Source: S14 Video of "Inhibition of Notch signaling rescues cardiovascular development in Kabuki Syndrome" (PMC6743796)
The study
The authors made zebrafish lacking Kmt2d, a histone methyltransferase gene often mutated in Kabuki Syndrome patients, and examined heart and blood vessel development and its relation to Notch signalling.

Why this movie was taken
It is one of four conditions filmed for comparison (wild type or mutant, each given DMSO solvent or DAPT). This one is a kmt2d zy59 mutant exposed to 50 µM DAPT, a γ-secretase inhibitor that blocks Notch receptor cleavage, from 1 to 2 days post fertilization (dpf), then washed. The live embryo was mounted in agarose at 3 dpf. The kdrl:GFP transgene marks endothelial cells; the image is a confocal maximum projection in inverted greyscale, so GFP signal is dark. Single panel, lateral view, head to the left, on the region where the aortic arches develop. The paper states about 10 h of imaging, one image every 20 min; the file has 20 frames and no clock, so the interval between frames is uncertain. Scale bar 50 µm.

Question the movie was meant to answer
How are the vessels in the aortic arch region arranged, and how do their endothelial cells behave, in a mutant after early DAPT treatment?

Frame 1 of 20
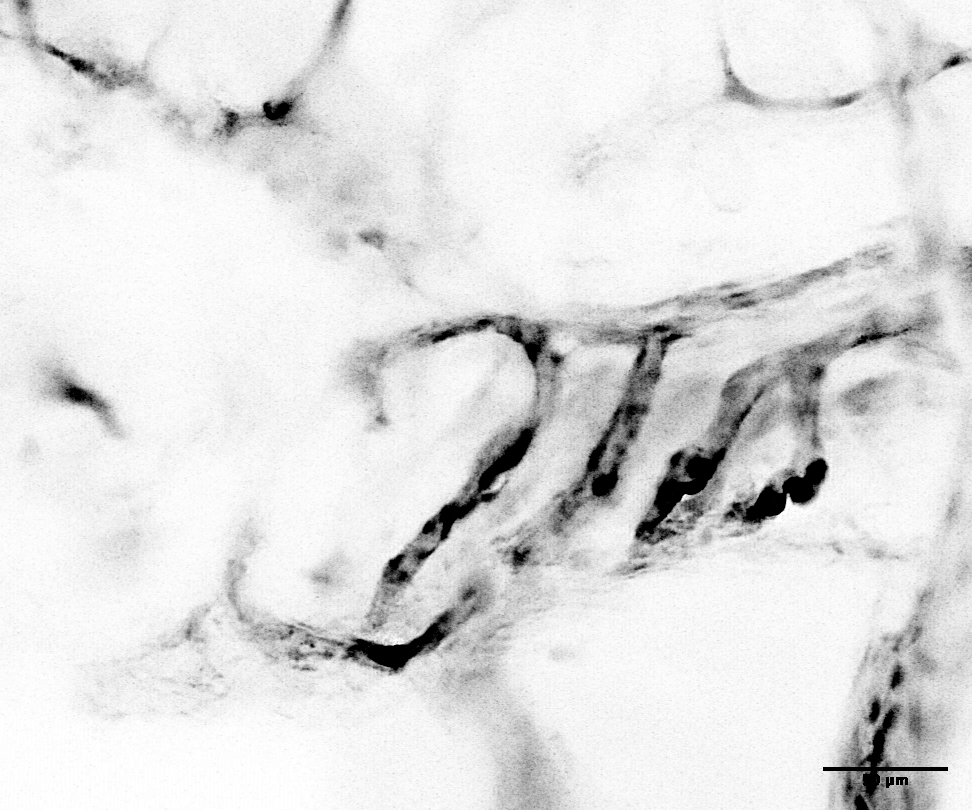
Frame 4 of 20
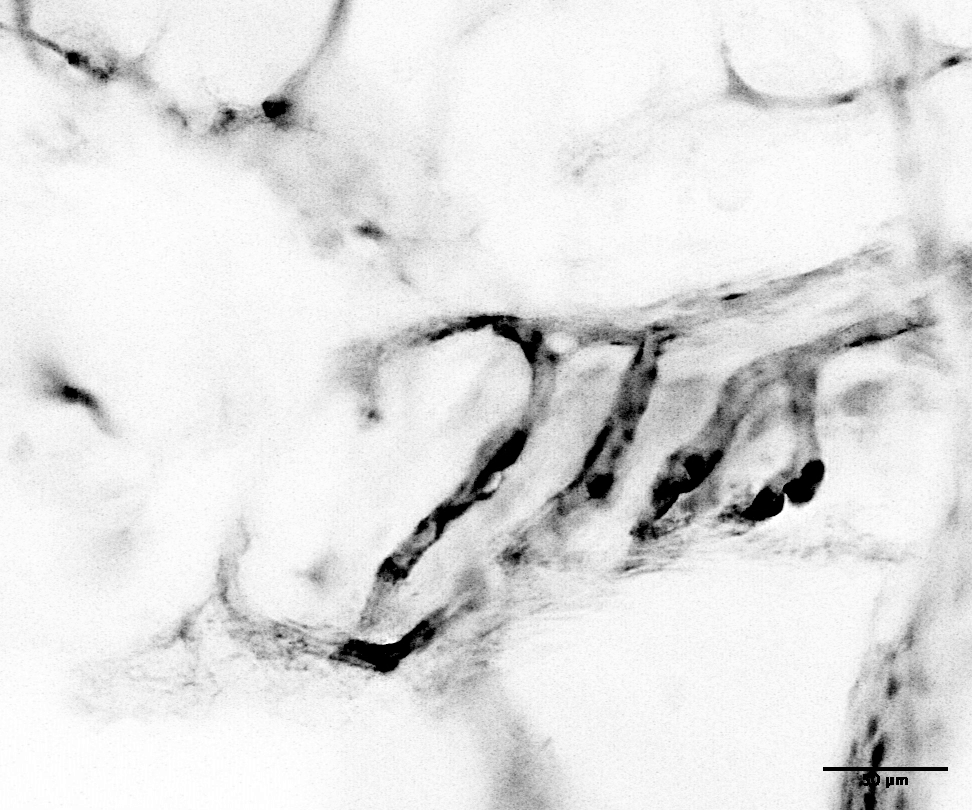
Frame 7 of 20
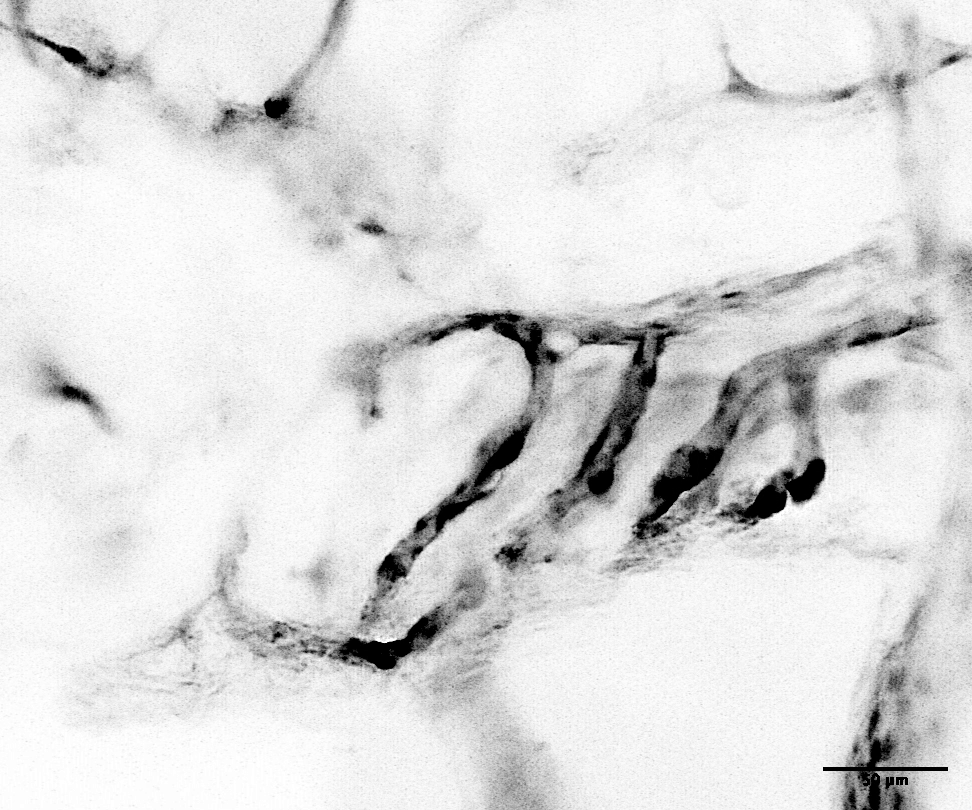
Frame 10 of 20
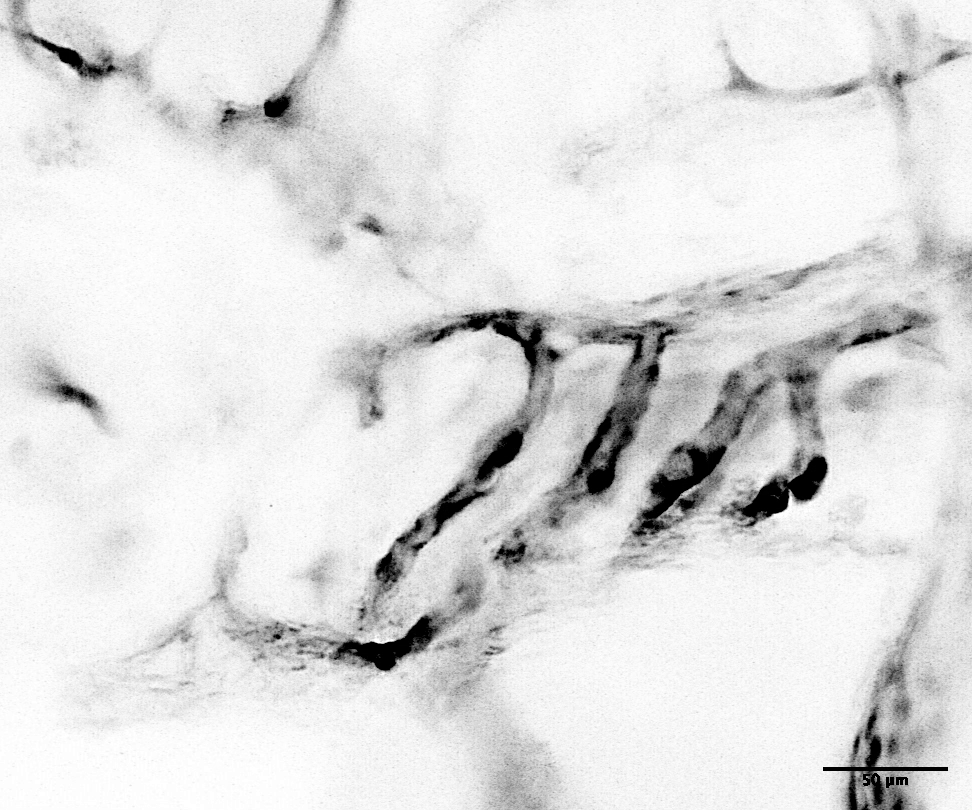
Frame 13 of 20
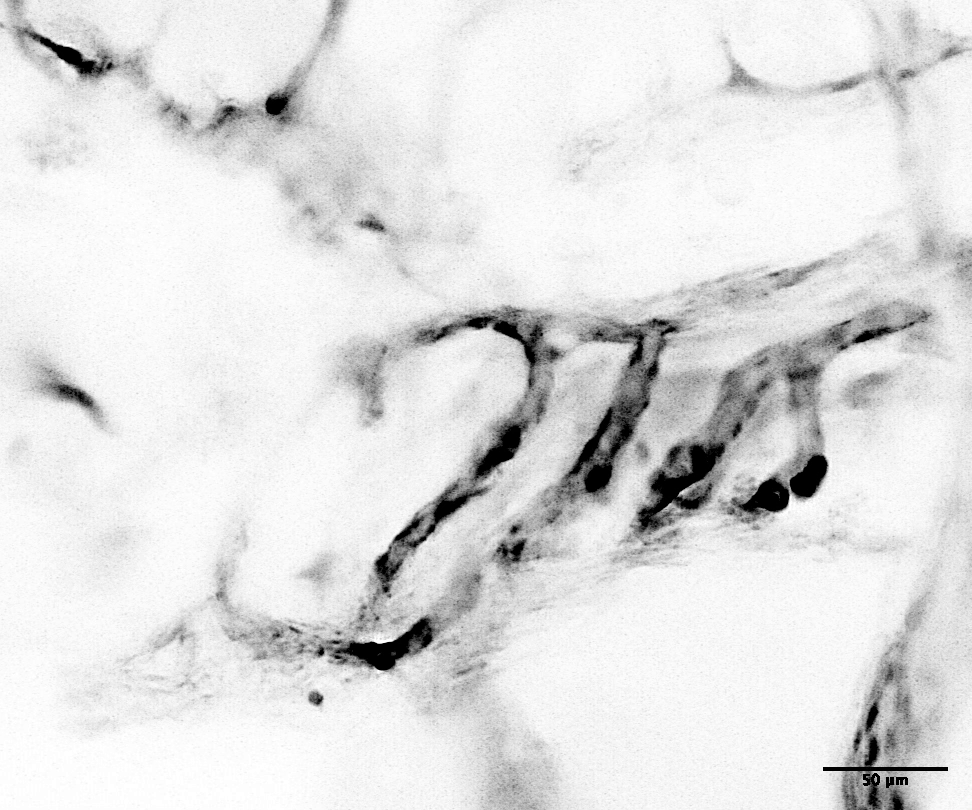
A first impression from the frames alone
A cell-bounded pocket clears, then refills, as if a lumen opened and failed. Seen: the pale pocket present at the start becomes clearest around frames 10 to 11, breaks into smaller pale patches (two or more small ovals at frame 17) and is grey and mottled by 19 to 20, while its thin rim and intense band remain. Inference: if it is a lumen, the defect would be in keeping it open, not in starting it, and weak flow or pressure could be responsible. Shifting cells or a collapsing vacuole would look the same. One open and close cycle cannot show rhythm.

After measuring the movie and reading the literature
Pale patch in arch flickers; no lumen shown
A small pale patch beside bright vessel cells grows paler and greyer over the movie, but most other patches of the same vessels vary as much, so it does not show a vessel cavity opening and then failing.

What cannot be tested comes first. A lumen claim needs optical sections, an apical or junctional marker, or a tracer; this movie is one projection of one embryo with cytoplasmic GFP, saturated in the key cells. The cause of the change is therefore untested.

In this DAPT-treated kmt2d mutant the arches hang from the lateral dorsal aorta and end in very bright endothelial cells. The pocket lies beside such a group in the vessel labelled AA5 (Fig 9H).

Seen: after registration the core goes from 75 to 97 by frame 4, falls to 67 at frame 7, rises to 119-122 at frames 10-11, dips to 91 at 14, returns to 109 at 15, falls to 73 at 19 and reaches 91 at 20 (repeated with local registration). The first reader's best frames are right, but this is several swings rather than one open-and-close cycle.

Is it unusual? No. With every patch registered on its own surroundings, 42 of 65 other grey patches in these arches vary at least as much by SD, and 48 of 65 by smoothed range. In the other 3-dpf movies the SD counts are 38 of 49 (wild type DMSO), 25 of 42 (mutant DMSO) and 13 of 31 (wild type DAPT), so in the last movie most patches are quieter than the pocket. The pocket never becomes paler than ordinary wall (122 against background about 245), though an open tube seen in projection would also be grey, so this is weak evidence. Its enclosure does not follow its clearing (depth 24 at frame 10, 52 at frame 11, up to 61 when greyer), while the same measure climbs from 11-27 to 106 for the plain ring in the AA6 group.

Against my reading: the rise at frames 7-11 is smooth, local and above noise; whole-field brightness explains only part (r = 0.26 for level, 0.48 for steps). My first favoured mechanism, a rim cell moving in and out, failed its test (r = 0.19, p = 0.42), and an apparent similar event in wild type S11 was not confirmed by measurement. I therefore claim only ordinary variation of a dim stretch of wall, cause unknown. A stable lumen is possible; an opening and failing one is not supported by 1 of 1 pocket.

The source paper does not describe the pocket. The nearest paper I opened, PMC4401649, shows a lumen deflating and inflating again in pruning veins with membrane markers; PMC10114070 shows failed arch lumens in cxcr4a mutants. Nothing new is established here, and flow and pressure were not measured.

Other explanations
1. Lumen that opens and then fails, about 7%: for, a roughly oval pale area with a smooth rise; against, no emptying below wall grey, several swings, enclosure unrelated to clearing. 2. Stable lumen whose calibre or contents are caught at different moments, about 15%: for, lumenised tubes in S11 also look grey between dark walls, and a tube in projection need not look empty, which also weakens my 'wall grey' argument against rival 1; against, no visible continuity with the upper arch. 3. Vacuole or rounding cell, about 4%: the AA6 ring shows a clear ring and this patch does not resemble it. 4. Pure focus or display change, about 4%: partial correlation with the field, but field brightness is alike in frames 1-4 and 10-12 while the pocket differs.

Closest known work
Nearest, PMC4401649 (opened at passages): in pruning zebrafish subintestinal veins a luminal compartment deflates and inflates again before collapse, with junction and membrane markers. Same: transient lumen as an idea. Different: vessel, stage, and a demonstrated lumen. PMC10114070 (opened at passages): cxcr4a mutants form thin arch sprouts that fail to organise a lumen; arches 5-6 are normally lumenised by 50 hpf. Same vessels; different mutant, no reopening. PMC6743796 (source, opened). PMC11564304 and PMC8380458: search openings only. What is left as new: nothing established.

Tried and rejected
Rim spot moving in and out as cause: no correlation with the core (r = 0.19, p = 0.42), and my visual reading that the spot is dark at frame 20 was wrong (87). A wild-type pale spot in S11 AA6 that fills over a few frames: the measurement jumps (15, 76, 62, 58, 27, 113, 28, 123...) and does not confirm it, so withdrawn. First patch null registered only AA5 and could inflate others; redone. Global brightness as sole cause (r = 0.26). Saturated-band area (r = -0.01). Drift of about 11 px each way, corrected. Repeated frames: none. Threshold-based pocket area: too threshold-dependent for a size curve.

